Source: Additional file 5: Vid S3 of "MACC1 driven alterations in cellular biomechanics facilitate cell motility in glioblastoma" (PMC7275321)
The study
The authors compare human glioblastoma cell lines, U251 and U138, with and without overexpression of MACC1, a gene linked to metastasis. They measure cell movement, stiffness, adhesion, cytoskeleton and the formation of 3D aggregates.

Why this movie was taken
It is the typical example of U251 cells in the aggregation assay. The caption does not say whether these are empty-vector control or MACC1-overexpressing cells. In the assay, 50,000 cells are plated in a 96-well coated with 4% agarose and left for 6 h before imaging, then imaged every 15 min for 72 h. There is one panel, in transmitted light, with no fluorescent marker; brightness relative to the background is used as a measure of compactness. The red outline is the aggregate edge found by the authors' software; the red mark inside is not explained, but may be the tracked centre. No clock or scale bar is printed.

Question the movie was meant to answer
How do the size, shape and compactness of a U251 aggregate change over time, and are changes the same throughout it?

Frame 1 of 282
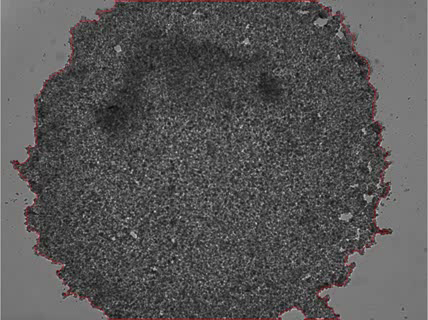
U251 glioblastoma cells that cannot grip the agarose beneath them can hold on only to each other, so the assay tests what cell-cell adhesion and contractility can build together. In other aggregating cells, cadherins (often N-cadherin in glioma) and integrins bound to secreted matrix such as fibronectin join neighbours, while actomyosin tension pulls the linked cells inward and rounds up the mass. The experiment asks how fast and how evenly this happens. MACC1 might shift that balance, but the status of these cells is not given.

About 6 h after plating, the cells form a broad, loose sheet rather than a spheroid. They still scatter light as separate grains, and small cell-free gaps remain, mostly near one side. The margin is ragged, with short projecting clusters, so tension has not yet smoothed it. The sheet nevertheless holds together as one body, with only a few cells or fragments outside, which suggests that settling and early contacts have gathered nearly all of them.

Density is already uneven: a darker arc ending in two dark patches lies off-centre, where cells are probably piled deeper or packing first. Uneven settling could explain this as well as local contraction. The sheet runs past the field at two edges, so its outlined area is an underestimate.

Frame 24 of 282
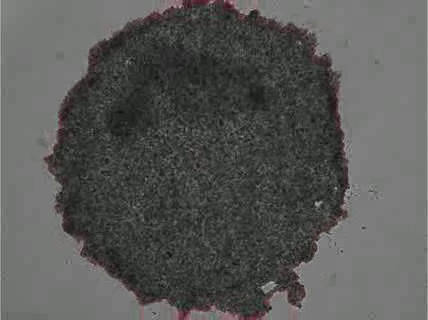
The U251 cells are now pulling their sheet inward as one connected body. Over about 5.75 h its width falls by roughly a fifth, at about 4% per hour at first and 2.5% per hour by the end, with few cells shed. The two dense patches approach each other by about 14% and the grains through the middle also draw together, so contraction is spread through the sheet, although the margin retreats somewhat more. That fits actomyosin tension passed between adherent cells, although a concave agarose surface could also help gather them.

Most gaps close and the interior darkens as cells pack or pile deeper; video compression accounts for some of the lost grain. Thin projections at the edge shorten into blunt lobes, and a dark rim develops along parts of the margin, probably where cells heap up as the edge retreats. At one corner, a gap narrows while the loose strand beside it draws into a rounded lobe, so cohesion there lags. The dense arc stands out less as its surroundings darken, but compaction remains uneven.

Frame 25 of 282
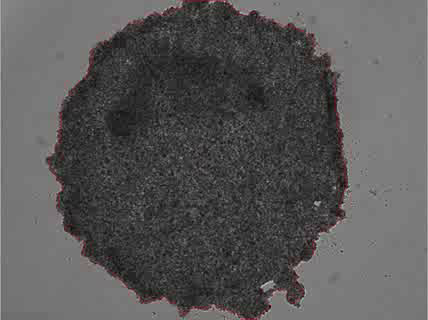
The U251 sheet changes little in these 15 minutes. Its margin moves inward by about 1% of its width at most, too little to separate from jitter in one step, but in line with the contraction so far. The cells therefore show no sign of a sudden collapse or of letting go of one another.

The sharper texture comes from a refresh of the video compression, not from cells loosening. It shows that cells through the middle still scatter light as separate grains, but it restores only a small part of the grain contrast lost since the start, so overlap of packed cells may account for much of the rest. The dark rim and the off-centre dense arc with its two patches survive the refresh, which supports real differences in cell depth or packing. The small gaps and the lobe at the corner also persist, so cells there have not yet closed ranks, probably because too few contacts span the gap to pull it shut quickly.

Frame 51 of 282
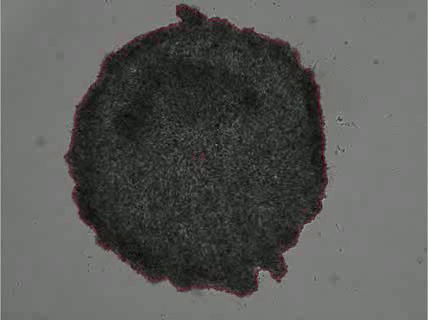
The U251 sheet keeps contracting as one body, but more slowly. Over 6.5 h its width falls by about 13%, or 2% per hour compared with more than 3% before. The two dense patches approach each other by about 10%, and grains through the middle draw together by a similar amount, so the interior still shortens along with the edge. Probably actomyosin tension now works against mounting resistance as cells stack and press together.

Packing is becoming more organised by position. The dark rim widens into a nearly continuous band while the middle stays paler and grainy, and the original arc and patches fade into it. This suggests that cells accumulate faster near the margin, perhaps because edge cells have no outer neighbours to balance their inward pull; a steeper edge that deflects light could add to the darkness.

The gap along one flank closes, so contacts did eventually bridge it. The corner gap shrinks to a slit at the head of the notch, where it seems to join the notch as the strand between them thins. The margin smooths, but the corner lobe and its open notch persist. A second lobe comes fully into view opposite, bringing the whole aggregate inside the field.

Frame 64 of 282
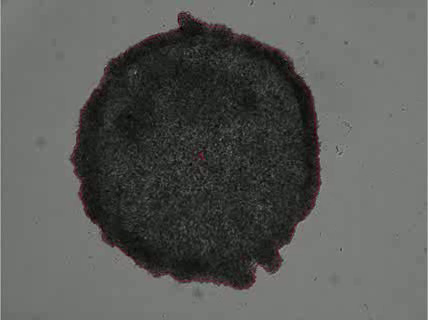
The U251 aggregate keeps shrinking at a similar or slightly slower pace, losing about 5% of its width in 3.25 h, but the cells doing the work now seem to lie mainly near the margin. The two dense patches barely approach each other, unlike before, while the edge retreats on all sides. Compression can hold faint patches in place, so this shift from sheet-wide to marginal contraction is tentative.

The rim supports it: the dark band extends around the shoulder where it was weak and gains a sharper inner border, while the middle stays pale and grainy. Edge cells are probably being heaped or folded onto their neighbours, thickening the rim faster than the centre, although a steeper edge would also darken it.

The kink on that shoulder smooths into a curve, as expected if tension runs along the margin. The opposing lobes shorten and the notch narrows without closing, so those cells are being drawn in but have not yet merged with the body.

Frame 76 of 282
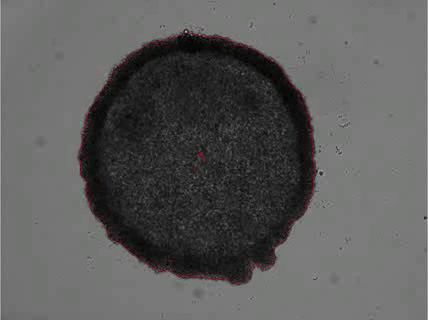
The U251 aggregate now shrinks mainly by gathering cells into its margin. Its width falls by about 5% in 3 h, the same pace as before, yet the two faint dense patches stay essentially as far apart. Their positions survive a compression refresh, which strengthens the earlier tentative shift from sheet-wide to marginal contraction.

The dark rim forms an almost unbroken ring, widening inward as the outer edge retreats, while the middle stays pale and grainy. Probably actomyosin tension curls or heaps the edge cells over their neighbours, so the ring thickens into a cuff around a thinner centre. A steeper edge would also darken it, and part of its late, abrupt darkening comes from the refresh.

One lobe is drawn in completely, leaving a dense knot in the rim and a bright rounded body outside, perhaps an excluded or dying cell. The opposite lobe shortens, but its notch stays open, so cohesion there still lags.

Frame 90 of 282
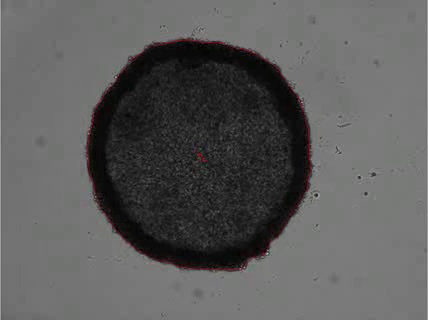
The U251 cells have pulled their last lobe into the body, so a contractile margin now encloses a nearly round aggregate. The notch fills gradually as its two sides draw together, leaving a shallow step. This fits tension along the rim plus new contacts across the gap, and shows that the late cohesion there was slow rather than absent.

The aggregate's diameter falls by about another 5% in 3.5 h, but the ring no longer widens much: its inner border moves inward about as fast as its outer edge. The ring becomes darker, more even in width and sharply bounded, so its cells are probably stacking higher or packing tighter as the circumference shortens. Part of that darkening arrives abruptly with a compression refresh. The knot left by the other lobe now bulges inward from the ring.

The middle no longer shares in the contraction. Its grains drift outward very slightly, by 1-2% over the interval, and its dense patches fade without converging, so the shrinking edge is gathering cells into the ring rather than pulling the whole sheet together. The middle stays pale and grainy and darkens only slightly, so compaction there still lags. The bright body at the edge is lost early; its fate is unclear.

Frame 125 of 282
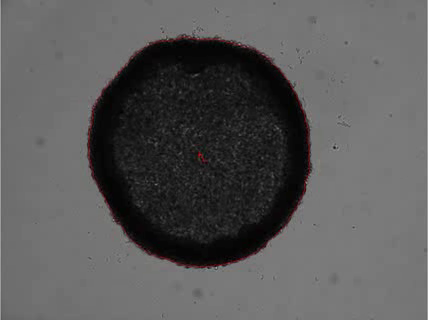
The U251 aggregate has almost stopped shrinking, yet its middle is now spreading while its cuff thickens. Its diameter falls by 1-2% in the first few hours, as the last step smooths into the margin, then recovers slightly. Probably contractile tension is nearly balanced by the resistance of packed cells; proliferation could also offset some shrinkage, but no divisions can be seen.

Grains throughout the middle move outward in all directions, stretching their pattern by about 8% over 8.75 h, while the ring's inner border closes on them by roughly 5-10% in diameter. The two meet head-on, which argues against cuff cells sliding inward over the middle. More likely, cells of the middle are drawn or pushed into the cuff and thicken it from inside, although what drives them is not shown; a change in the aggregate's curvature could also magnify the pattern optically. Outline size alone would miss all of this.

The middle darkens by nearly a fifth and then levels off after about 6.5 h, so it is not simply thinning as it spreads. The border's advance is uneven, with a dense bulge persisting on one side and a later one opposite.

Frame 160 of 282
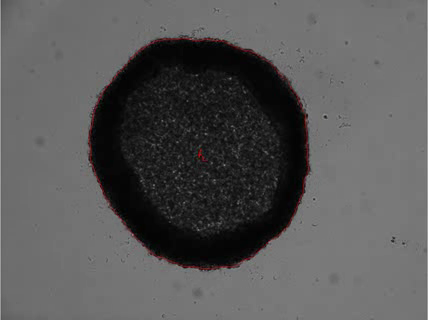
The U251 cuff keeps growing inward inside an aggregate whose outer size has essentially stopped changing. Over 8.75 h the width shifts by about 1%, while the dark ring narrows the paler middle a little each hour. This second interval of the same kind strengthens the view that outline and internal packing have become uncoupled.

The advance is lopsided: the middle narrows by about 12% between two opposite flanks but only 3-5% lengthwise, leaving it oval. The outer margin near the thicker flank flattens slightly, so the aggregate becomes subtly angular. Probably the cuff's cells stack or contract more strongly there, perhaps because more cells were gathered there earlier. One dense bulge blends into the ring as it thickens; the opposite one shrinks but still indents the inner border.

Grains of the middle drift outward for about another 5 h, adding 4-5% to the earlier spread, and then stop. The border continues inward over grains that no longer move, so cells there seem to be overtaken where they sit, by deepening or packing, rather than pushed ahead of the cuff. The middle holds an almost constant, grainy brightness, although compression refreshes sharpen its texture.

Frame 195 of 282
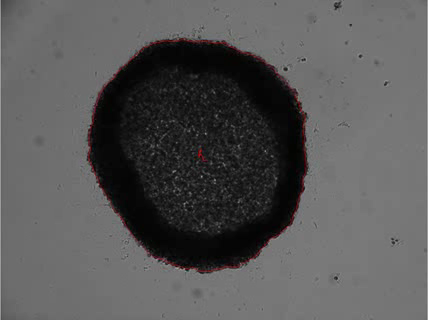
The U251 cuff nearly pauses in its inward growth, while the middle begins to let more light through. Over 8.75 h the aggregate's overall width and length barely change, and the middle loses about 8% of its area compared with about 15% in the previous interval, very little of it in the last 4-5 h. What advance remains lies mainly on the flanks; one flank's outer margin also flattens a little, making the body more angular. Tension there probably only slightly exceeds the resistance of the packed cells.

The grains of the middle now keep their positions. The middle brightens by several percent, except toward one end, which stays dim and whose border with the ring blurs. Brightening is the opposite of what further packing would give, so cells outside that dim end may be thinning out, flattening or dying.

The outer margin, smooth earlier, gradually becomes bumpy with small rounded protrusions. Surface cells may be rounding up, dividing or loosening as they die. Dark clumps drift past and one settles nearby; these may be dead cells or debris, but none is seen clearly leaving the aggregate, so shedding remains unproven.

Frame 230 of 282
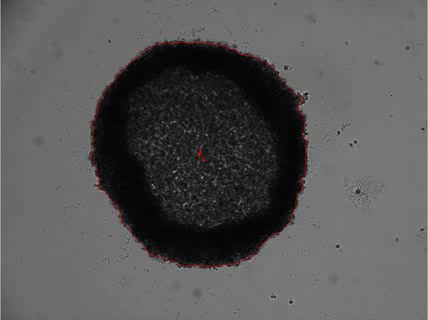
The U251 cuff resumes its inward growth, although the middle it encloses is becoming more transparent. Over 8.75 h the aggregate's width barely changes, but its length falls by roughly 3% as the margin draws in at both ends, and the paler middle narrows by about 5-6% in both directions. Contractile tension therefore probably still slightly exceeds the resistance of the packed cells.

The border advances mainly along the thickest flank, where dense cells bulge gradually into the middle as a step, and around the adjoining end. Bright grains ahead of it stay in place until it reaches them, which favours cells deepening or packing where they are over an inward slide. The rest of the middle brightens by about a tenth, so compaction is confined to the cuff; cells farther in may be thinning out, spreading or dying.

The outer margin grows bumpier and its outermost layer more translucent, with small rounded cells or clusters projecting. Within about 2 h a dark clump drifts in from the medium and docks against one shoulder, where more pieces join it. That roughness is therefore partly captured material, and loose cells near the aggregate need not have been shed from it.

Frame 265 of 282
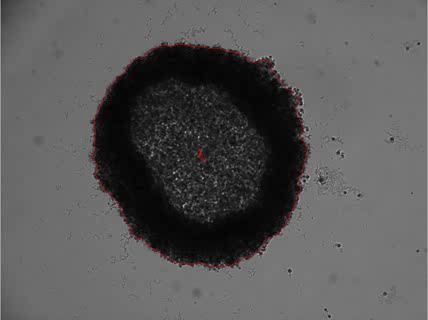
The U251 cuff grows inward faster while one shoulder collects loose cells and the surface roughens. Over 8.75 h the aggregate's diameter falls by only 1-1.5%, but the paler middle narrows by roughly 10% in both directions, nearly twice the previous change. The advance is greatest at the end that stayed dim and on the flank beside the rough shoulder. Because that end was dim before joining the ring, its cells were probably already deeper or more packed. Elsewhere the grains of the middle hold still and brighten by another 15% or so, so the space inside the cuff is clearing rather than compacting.

About 2.5 h into the interval a clump of rounded cells appears against the shoulder between one frame and the next and stays; a second drifts in from the medium toward the same shoulder within the next hour. Captured clumps therefore explain much of the fraying there. The rim beneath also lets through more light and breaks into separate rounded cells, as do other stretches of the margin, so surface cells are probably losing adhesion or dying as well. No cell is clearly seen leaving, and the aggregate as a whole still holds.

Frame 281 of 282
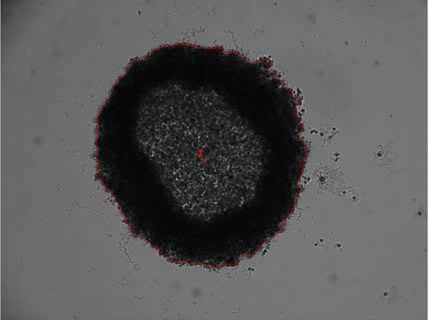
The U251 cuff is still growing inward at the end of imaging, about 76 h after plating, at much the same pace as before. In 4 h the paler middle narrows by roughly 4-5%, or about 11% of its area, while the outer diameter falls by 1% or less. The border advances around the whole ring, slightly more along the thickest flank and the side next to it, whose outer margin also draws in a little. Grains deeper in the middle hold their positions, again favouring packing or deepening in place at the border, although compression can freeze them.

The middle remains brighter than it was two days into imaging and brightens slightly further, so its own cells are not packing more tightly; some may have thinned out, flattened or died. The rough shoulder keeps its loose, rounded cells, and the margin also becomes grainier and more translucent along other stretches, so surface cohesion is probably weakening beyond the shoulder.

These cells have thus built a dense cuff around a thinner, less compact middle rather than a uniform spheroid. The cuff's core is almost opaque, so brightness can no longer report further packing within it.

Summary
U251 cells that cannot grip agarose cling to each other and probably pull inward by actomyosin tension. Times are hours of imaging, which began 6 h after plating. At 0 h they form a loose, gapped sheet with a ragged edge. By 12.5 h its width has fallen by about 30%, while its two dense patches and the grains between them also draw together, though somewhat less than the edge, so contraction was sheet-wide. At about 15 h the middle stops contracting while the edge keeps retreating. By 22 h the last lobe has merged and a dark, nearly round cuff, probably heaped cells, encloses a paler middle. Outer shrinkage then almost stops, while from about 18 to 36 h the grains of the middle drift outward, spreading by roughly 15% toward the cuff. The cuff thickens inward until 70 h, with a near-pause at about 44-49 h. From about 45 h the middle becomes brighter again and the outer surface rougher, and clumps from the medium dock on one shoulder at about 50 and 60 h. The aggregate never becomes a uniform spheroid.

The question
The movie answers this clearly for size and outline shape, but only partly for compactness. Width falls by about 40% by 22 h, then mean diameter by only about 5% up to 70 h (frames 1, 90, 281); early shrinkage is underestimated because the sheet overruns the field. The outline changes from ragged to nearly round, then slightly angular and bumpy (frames 1, 90, 195, 281).

Changes are not uniform: from frame 90 to 281 the paler middle loses more than half its area, unevenly around the ring, while the outer area falls only about 10%. Brightness reverses: mean light through the aggregate falls from 0.60 of background at the start to about 0.19 at 44 h, then rises to about 0.23, because the middle and the outermost rim clear while the cuff widens. Brightness mixes depth with packing and saturates in the cuff, so it cannot rank compactness late on. In the study's U138 movies the whole aggregate becomes opaque, so a pale middle is not inevitable in this assay. One aggregate of unstated MACC1 status cannot show MACC1's effect.

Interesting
1. The middle stops contracting at about 15 h and then spreads outward from about 18 to 36 h, while the cuff's inner border closes on it. The same spread occurs in both panels, empty-vector and MACC1, of the study's U251 comparison movie, at different times, so I am confident of the motion in transmitted light. Cells may be pulled into a contracting cuff or pushed by growth, but a change in curvature could magnify the pattern optically. Light-sheet imaging of sparsely labelled cells, with EdU, phospho-myosin staining, rim ablation and blebbistatin, would separate these.

2. After about 36 h the border advances over grains that hardly move, and from about 45 h the middle brightens by more than a third. Cells at the border may pack or deepen in place while those farther in thin out, flatten or die. I am confident of both changes, but not of their cause, because compression can freeze grains. Thickness maps, 3D nuclear tracking and live death dyes would help.

3. The rough shoulder is at least partly captured material: a clump is seen drifting in and docking at about 50 h, and another appears there at about 60 h. The margin also becomes translucent and grainy elsewhere, which could mean local death, lost adhesion or extrusion. Live caspase and membrane-integrity dyes, cadherin staining and pre-labelled aggregate cells would distinguish capture from shedding.

